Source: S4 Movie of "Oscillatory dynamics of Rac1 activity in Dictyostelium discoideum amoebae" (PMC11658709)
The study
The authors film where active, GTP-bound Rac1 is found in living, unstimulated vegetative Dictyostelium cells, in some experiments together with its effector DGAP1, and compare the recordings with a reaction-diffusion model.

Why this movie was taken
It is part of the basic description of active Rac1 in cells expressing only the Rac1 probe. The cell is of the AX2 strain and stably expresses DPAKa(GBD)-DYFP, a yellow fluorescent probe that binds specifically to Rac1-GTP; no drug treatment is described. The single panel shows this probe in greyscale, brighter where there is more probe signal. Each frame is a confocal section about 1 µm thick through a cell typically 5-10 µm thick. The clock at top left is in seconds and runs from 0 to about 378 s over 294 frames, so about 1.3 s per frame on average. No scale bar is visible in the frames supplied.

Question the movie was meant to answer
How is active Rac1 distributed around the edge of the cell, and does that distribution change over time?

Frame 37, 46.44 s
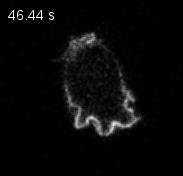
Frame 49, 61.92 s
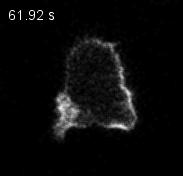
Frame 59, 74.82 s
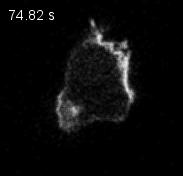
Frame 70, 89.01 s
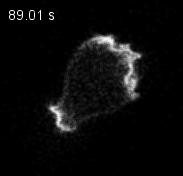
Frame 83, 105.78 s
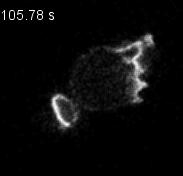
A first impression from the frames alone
A broad front loses its middle, and its two corners become poles of a new, roughly perpendicular axis. Seen twice: a two-ended state resolves to one broad front (46 s; 298 s), the middle of that front dims first (about 51-62 s; about 301-311 s), and both corners stay active. In the second case the corners become the opposed domains seen at 330-350 s. In the first, one corner persists while the other domain travels up the flank before the pair is re-established at 89 s. Inference: because the corners lie across the old direction of extension, centre-out inactivation would turn the axis without a separate orientation cue. Front splitting is known in Dictyostelium; its possible role as the geometric cause of the perpendicular alternation is what deserves attention. The other two turns took different routes (a rounded interlude and domain travel), so this is not the only mechanism.

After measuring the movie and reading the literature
Active-Rac1 front splits, but rarely predicts turns
Once in this amoeba a wide patch of active Rac1 faded in its middle and its two ends became the new opposite ends of the cell, but across four two-ended cells such fading was not followed by a change of axis more often than chance.

The idea that splitting turns the cell did not pass its test. In four two-domain cells, centre-first fading of active Rac1 was followed by an axis change over 45 degrees in 6 of 8 events in S4, 13 of 20 in S8, 1 of 2 in S2 and 0 of 3 in S6. None exceeds that cell's own base rate (0.61, 0.71, 0.89 and 0). The line between the flanks predicted the later axis within 30 degrees in 14 of 33 events. S4 leans the predicted way (5 of 8, p=0.16). Because S4, S8 and S2 turn so often, the test is weak and cannot exclude a small effect.

What is seen is narrower. In 1 of the 2 stated events the sequence is clear. A bottom domain near 250-260 degrees forks. One branch moves left to 132 degrees, the other right to 312-342. The gap falls from 599 to 331 in about 8 s while the left corner rises; the right corner dips, then recovers. Both are poles at frames 256-272. The fork starts about 20 s before the stated time, and the shape axis turns about 60 degrees, not 90.

The other event is half a case. The left corner lasts, but the right end of the front fades and activity travels up the flank. The detector puts the loss to the right of the middle. A diffuse left corner leaves out-of-plane membrane possible.

In S8 one similar sequence shows DGAP1 rising about threefold where the front dims. However, Rac1 there is not monotonic and the flanks also fall by frame 286, so this only suggests local inactivation. Cause is untested in S4.

Centre-first fading is as frequent in the stationary dipole S6 (11.5%) as in S4 (9.0%), and edge-first fading is commoner in all six movies. No critical length emerged.

The source names the 90-degree shifts, describes Rac1 moving in two opposite sections for one-domain oscillations, and plots a dipole kymograph against a simulation. Perpendicular re-extension, pseudopod splitting, cup splitting and Rac inhibition at the centre of fronts are all in print. What remains is one clear event of a known kind: both halves of a split front becoming the next pair of poles.

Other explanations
1. The reader's claim: centre-out inactivation is a geometric cause of the turn (about 10%). For: the late S4 event; 5 of 8 S4 events predict the later axis within 30 deg. Against: no significant excess of turns in any movie, 0 of 3 in S6; early event keeps one corner only.

2. Ordinary pseudopod or ruffle splitting plus competition (about 50%; overlaps with the best explanation). For: known in Dictyostelium; the early event keeps one corner. Against: both products last in the late event.

3. Macropinocytic cup splitting or cup cross-section (about 30% as a contributor). For: the late left corner folds and a bright vesicle appears at frames 242-250; AX2 cups are known to divide. Against: the final domains are long lateral fronts.

4. Section artefact, centre active outside the 1 micron plane (about 15% late, 35% early; judgement). The late mid contour stays visible but dim; the early left corner is diffuse. No z-stack exists here, so this cannot be tested.

5. Shape sets the poles first (about 20%). The shape axis lags the intensity axis in the early turn and roughly coincides in the late one, which does not favour it.

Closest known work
Nearest: PMC11658709 (source, opened in passages and figures). Same cell and 90-degree shifts; division into two counter-moving sections is given for oscillating monopoles. Left as new: one S4 event in which both halves of a split front become the next dipole.

PMC2581918 (opened): vegetative Dictyostelium re-extend pseudopodia perpendicular to the long axis, period 2.5-3.5 min. Same alternation; no splitting route in the passages read.

PMC2668753 (opened): split pseudopodia at about 55 deg; about 10% of splits give a Y of equal extensions, one of which retracts. Same splitting; starved cells, no lasting pair of poles.

PMC10553818 (opened): local negative feedback on Rac at the front centre, edges more responsive, in neutrophil-like cells. Related mechanism; other cell type.

PMC5154761 (opened): 62% of AX2 macropinocytic cups start by splitting of existing cups.

Search only, not opened: PMC6799977, PMC2645504.

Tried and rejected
Splitting predicts turning: tested, not supported in 4 of 4 movies. Splitting is special to turning cells: rejected, since centre-first dimming is 9.0% in S4, 12.5% in S8, 13.3% in S2 and 11.5% in the stationary dipole S6; S6 also splits at frame 50 without a turn. Critical length: not supported; S4 splits started from 13-65% of the perimeter and their number depended on threshold (9 or 7). DGAP1 leading Rac1 loss (-0.88 at a 20-frame lead): not relied on, because it comes from one smoothed 80-frame stretch. Repeated frames and saturation: excluded. Limits: the detector finds the late event in the middle (259 deg) but the early one off-centre; it also flags many small events not checked by eye. S5 kymographs are noisy. Eye-matching to S1B labels suggests the movie clock may run about 1.2-fold slow (not measured), so absolute times are uncertain.

